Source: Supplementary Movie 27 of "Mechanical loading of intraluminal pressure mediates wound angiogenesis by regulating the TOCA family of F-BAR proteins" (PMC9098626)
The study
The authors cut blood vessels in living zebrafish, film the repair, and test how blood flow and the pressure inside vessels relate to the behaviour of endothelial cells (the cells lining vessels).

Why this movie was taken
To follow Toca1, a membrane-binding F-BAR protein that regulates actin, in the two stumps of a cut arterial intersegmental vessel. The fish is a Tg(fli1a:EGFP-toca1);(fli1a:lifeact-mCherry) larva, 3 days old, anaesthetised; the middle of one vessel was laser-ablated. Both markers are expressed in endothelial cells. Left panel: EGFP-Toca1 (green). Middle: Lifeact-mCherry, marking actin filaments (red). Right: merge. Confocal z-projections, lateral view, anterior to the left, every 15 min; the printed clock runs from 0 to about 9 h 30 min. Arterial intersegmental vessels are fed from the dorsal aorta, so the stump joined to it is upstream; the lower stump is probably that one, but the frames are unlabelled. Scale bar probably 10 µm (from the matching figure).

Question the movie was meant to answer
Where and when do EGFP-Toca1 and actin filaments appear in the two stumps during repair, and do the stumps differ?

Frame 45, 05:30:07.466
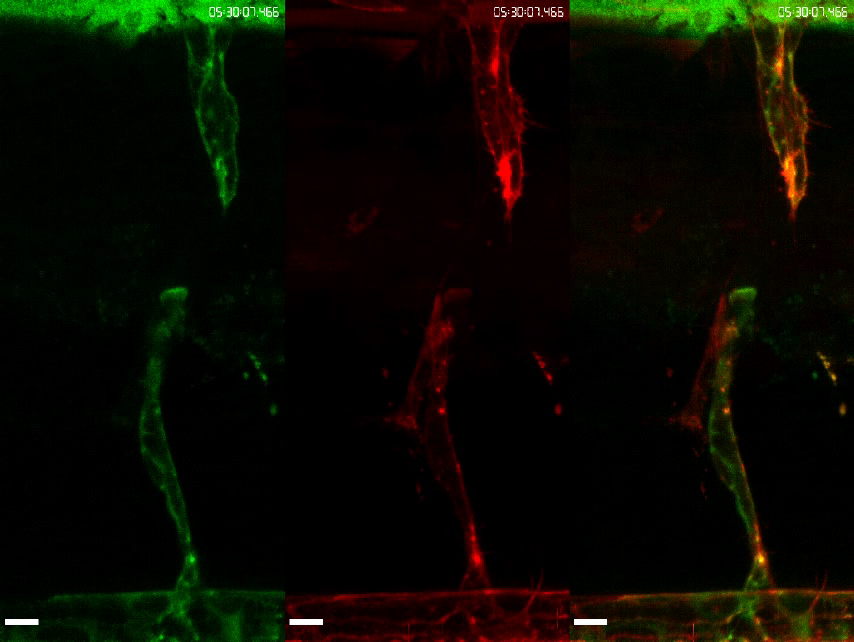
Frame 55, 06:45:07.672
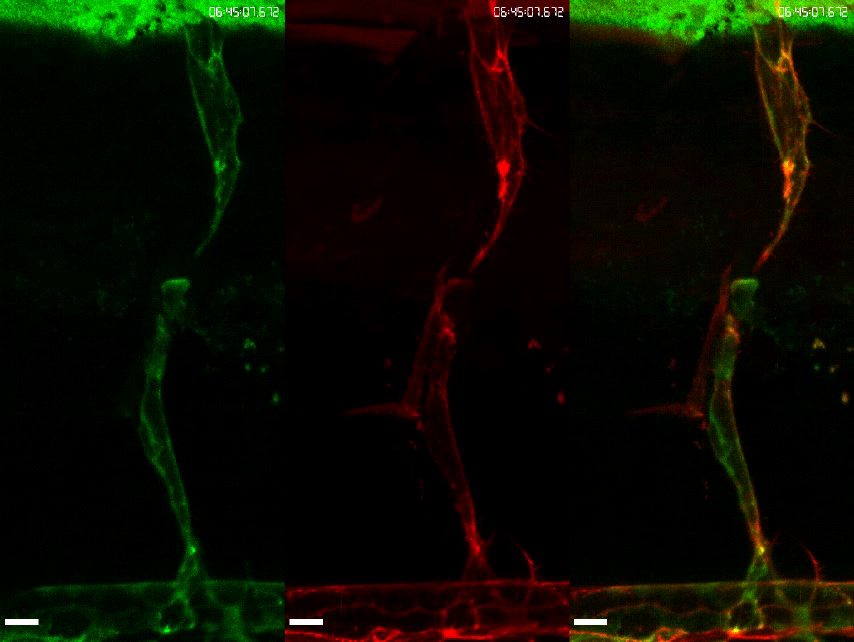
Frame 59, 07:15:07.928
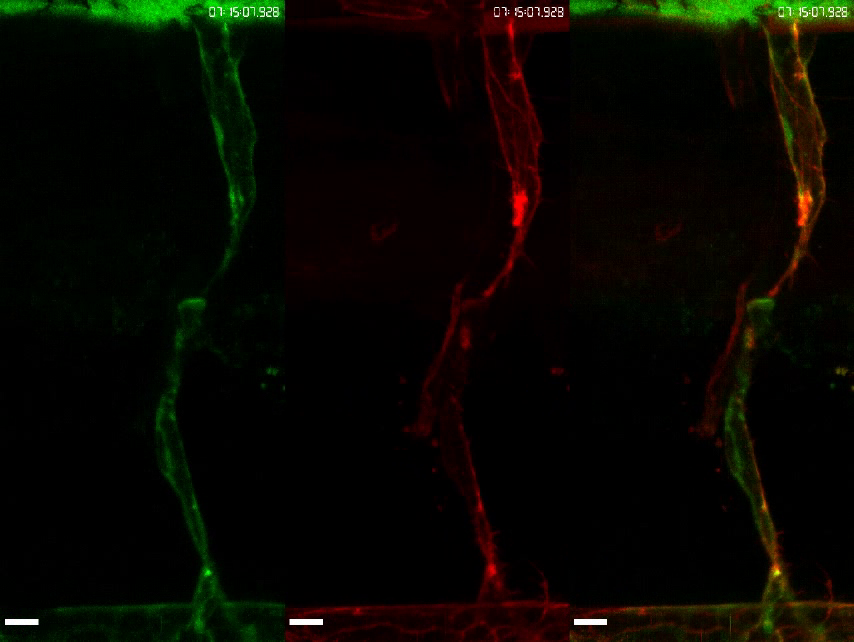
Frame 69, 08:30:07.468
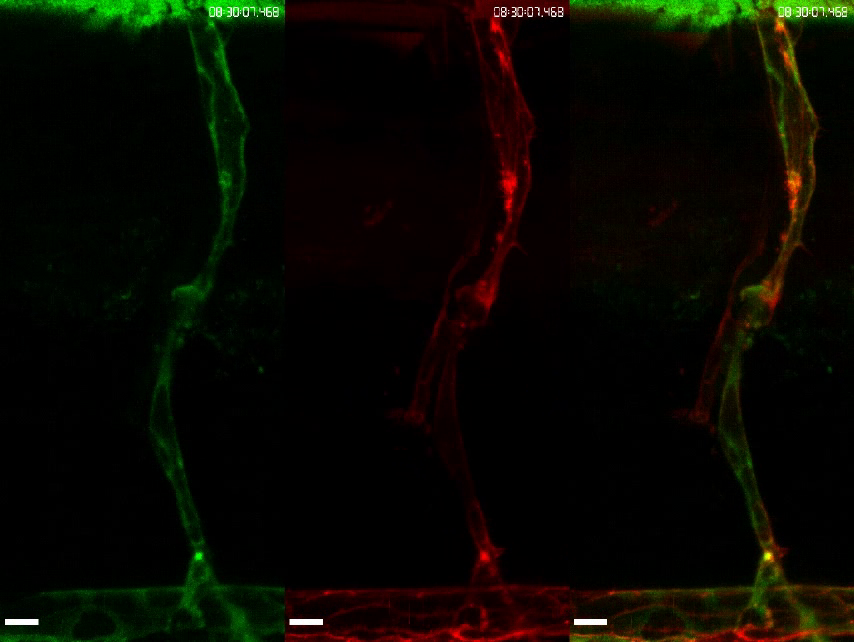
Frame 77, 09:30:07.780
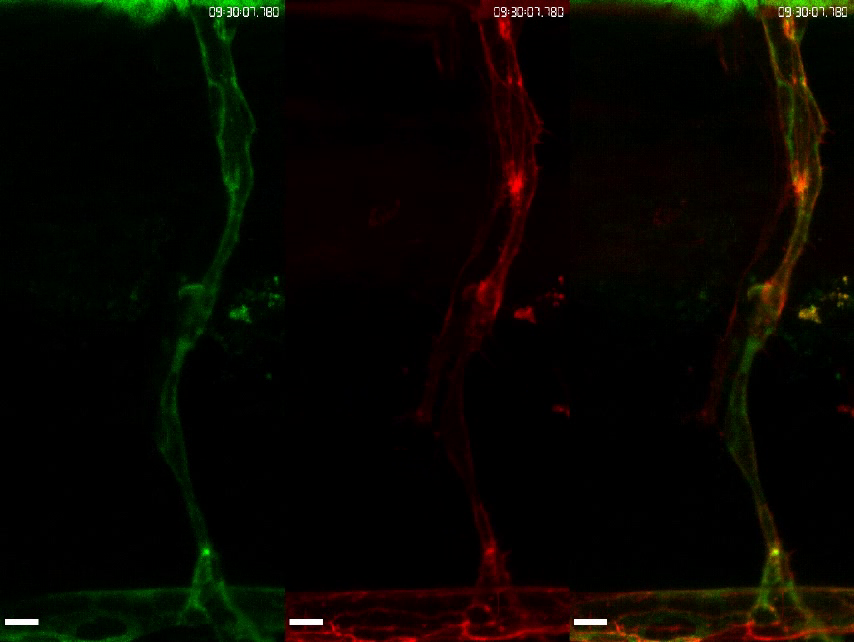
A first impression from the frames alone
Actin encircles a rounded dark space where the fronts meet, then the space is filled. Seen: Lifeact rises beneath the fragment at 7:45, before the upper foot is seen to touch it. By 8:30 it surrounds a dark space about 10 µm across, and by 9:30 the upper foot occupies much of it, with the dimmed cap still beside the cord. Inference: the possibilities are endothelial cells wrapping or engulfing laser debris, a local lumen pocket between two meeting tips, or an actin ring at a new contact. Early actin on the lower side would mean the lower cell prepares for contact rather than passively receiving the upper one. Notes on Supplementary Movie 25 describe a similar swelling, so it may recur.

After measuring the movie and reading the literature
Regrowing vessel tip overlies a leftover shell
When a cut zebrafish vessel grew back, in each of three filmed repairs its advancing tip came to overlie or pass beside a rounded leftover that was already in the gap in the first frame, and the supposed actin ring is mostly that leftover plus the tip in projection.

A zebrafish intersegmental vessel was cut by laser and its upper, downstream stump grew down to meet the lower one. The first reader saw actin encircle a dark space under a bright cap and suggested that the lower cell prepares for contact.

What is untested comes first. The movies are flat projections without membrane, junction or death markers. They cannot show whether the tip touches the body under the cap, what that body is, or whether it matters for repair.

The rise in actin is real in this one event: 9-12 units at 7:15-7:30, 31 at 7:45, about 90 by 9:00, around a space about 10 um across. The ring as a new structure does not hold. Its roof is a cap already there in frame 1, red and green; its left side is a separate strand; and the ring score is as high two hours before contact. Only the right wall, the arriving foot, and the floor are new. The space was already low in red and holds green, so a hollow is not shown here.

Order and ownership stay open. A thin tip from the foot meets the cap in projection at 7:00-7:15, but only at the lower threshold. At 7:45 the patch's linkage favours the lower stump, at about cap background; by 8:00 it favours the foot.

Other movies suggest a simpler reading. A rounded body is in the gap from the start in 4 of 6 movies including this one, and the upper tip overlies or passes it in 3 of 3 Lifeact repairs. In Movie 25 the foot covers the right half of a hollow dome. In Movie 22 the bright share of the body's upper half goes from 0.00 to 0.49 by 2:30 and 0.02 by 4:10, and the shell remains at 7:30. Against this, that body brightened before the tip came, so it may not be inert, and the Movie 21 body disappears.

Engulfment is not favoured: cap fading follows its earlier course after contact. Shrinking and dimming in Movie 22 keep it possible. A junctional ring is a known step of joining but would not explain a body that precedes contact.

The paper shows these bodies unlabelled in Figs 5 and 9a and Supplementary Fig. 12e. Nearest opened work, PMC6028026, describes macrophages in such gaps. What is left is a small descriptive lead; most of the first reader's ring is projection over a leftover.

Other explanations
1. Depth overlap without contact: about 30%, a version of the main reading. For: z-projection. Against: only the shape of the Movie 22 plaque, judged by eye.
2. Lumen pocket or junctional ring of ordinary vessel joining: about 15%. For: an established step where tips meet. Against: roof pre-exists here, hollow predates contact in Movies 25 and 22. No junction or lumen marker, so a small ring hidden in the floor is not excluded.
3. Engulfment by the tip: about 10% (transient wrapping is not excluded). For: Movie 22 plaque, and its shell shrinks and dims (radius 26 to 22 px, 132 to 71), though bleaching was not measured. Against: cap fading does not change on contact; bodies remain in 25 and 22.
4. Roaming red cell as source of the 7:45 patch: about 10%. For: such cells visit the dome in Movie 25 and gather on the body in Movie 21, later gone. Against: the patch joins the foot by 8:00.
5. Lower cell acts first: about 15% here. For: linkage at 7:45 (stump 25, foot 8); Movie 25 lower-tip red rises 55 to 192 before contact, dipping to 29 at one early point. Against: linkage at 8:00 favours the foot; a dim rounded cell sits against the Movie 25 tip.
Rivals 3-5 concern parts of the event and may coexist with the main reading.

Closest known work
Nearest opened: PMC6028026 (passages): laser-cut zebrafish intersegmental vessels; macrophages occupy the gap and hug the repairing vessel; in mouse wounds they take up endothelial material. Same: injury, gap, roaming cells. Left as new: only a description of the vessel tip overlying or passing a body that outlasts joining (3 Lifeact repairs).
PMC8380458 (passages): normal joining by filopodial contact, junctional ring and luminal pocket. Same: ring where tips meet. Differs: junction proteins, no pre-existing body.
PMC5493593 (passages): macrophages at ruptured vessels; cites Liu et al. on laser ruptures joined by macrophage pulling. No remnant in the passages read.
Abstract only: PMC4553390 (microglia clear laser-killed neurons); PMC6863948 (new sprouts favoured over reuse of regressed vessels, mouse cornea).
Seven title and abstract searches gave no closer case; that is weak evidence of absence.

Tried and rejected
Ring score: not specific, high before contact. Extra loss of cap signal on contact: not found, whole cap or left half (one point +2.1 s.d. at 8:30). Lower-stump origin of the patch: undecided at 7:45, disfavoured at 8:00. Movie 25 dome numbers after frame 62 discarded, match about 0.5. Movie 22 rim radius unreliable at 2:30 and 4:10 (5 and 12 px, plaque or interior taken as rim), body centres set by hand; the script's clock labels after 3:20 read 0 and were replaced by the printed clock. Movie 5 too coarse; Movie 20 only a small body.

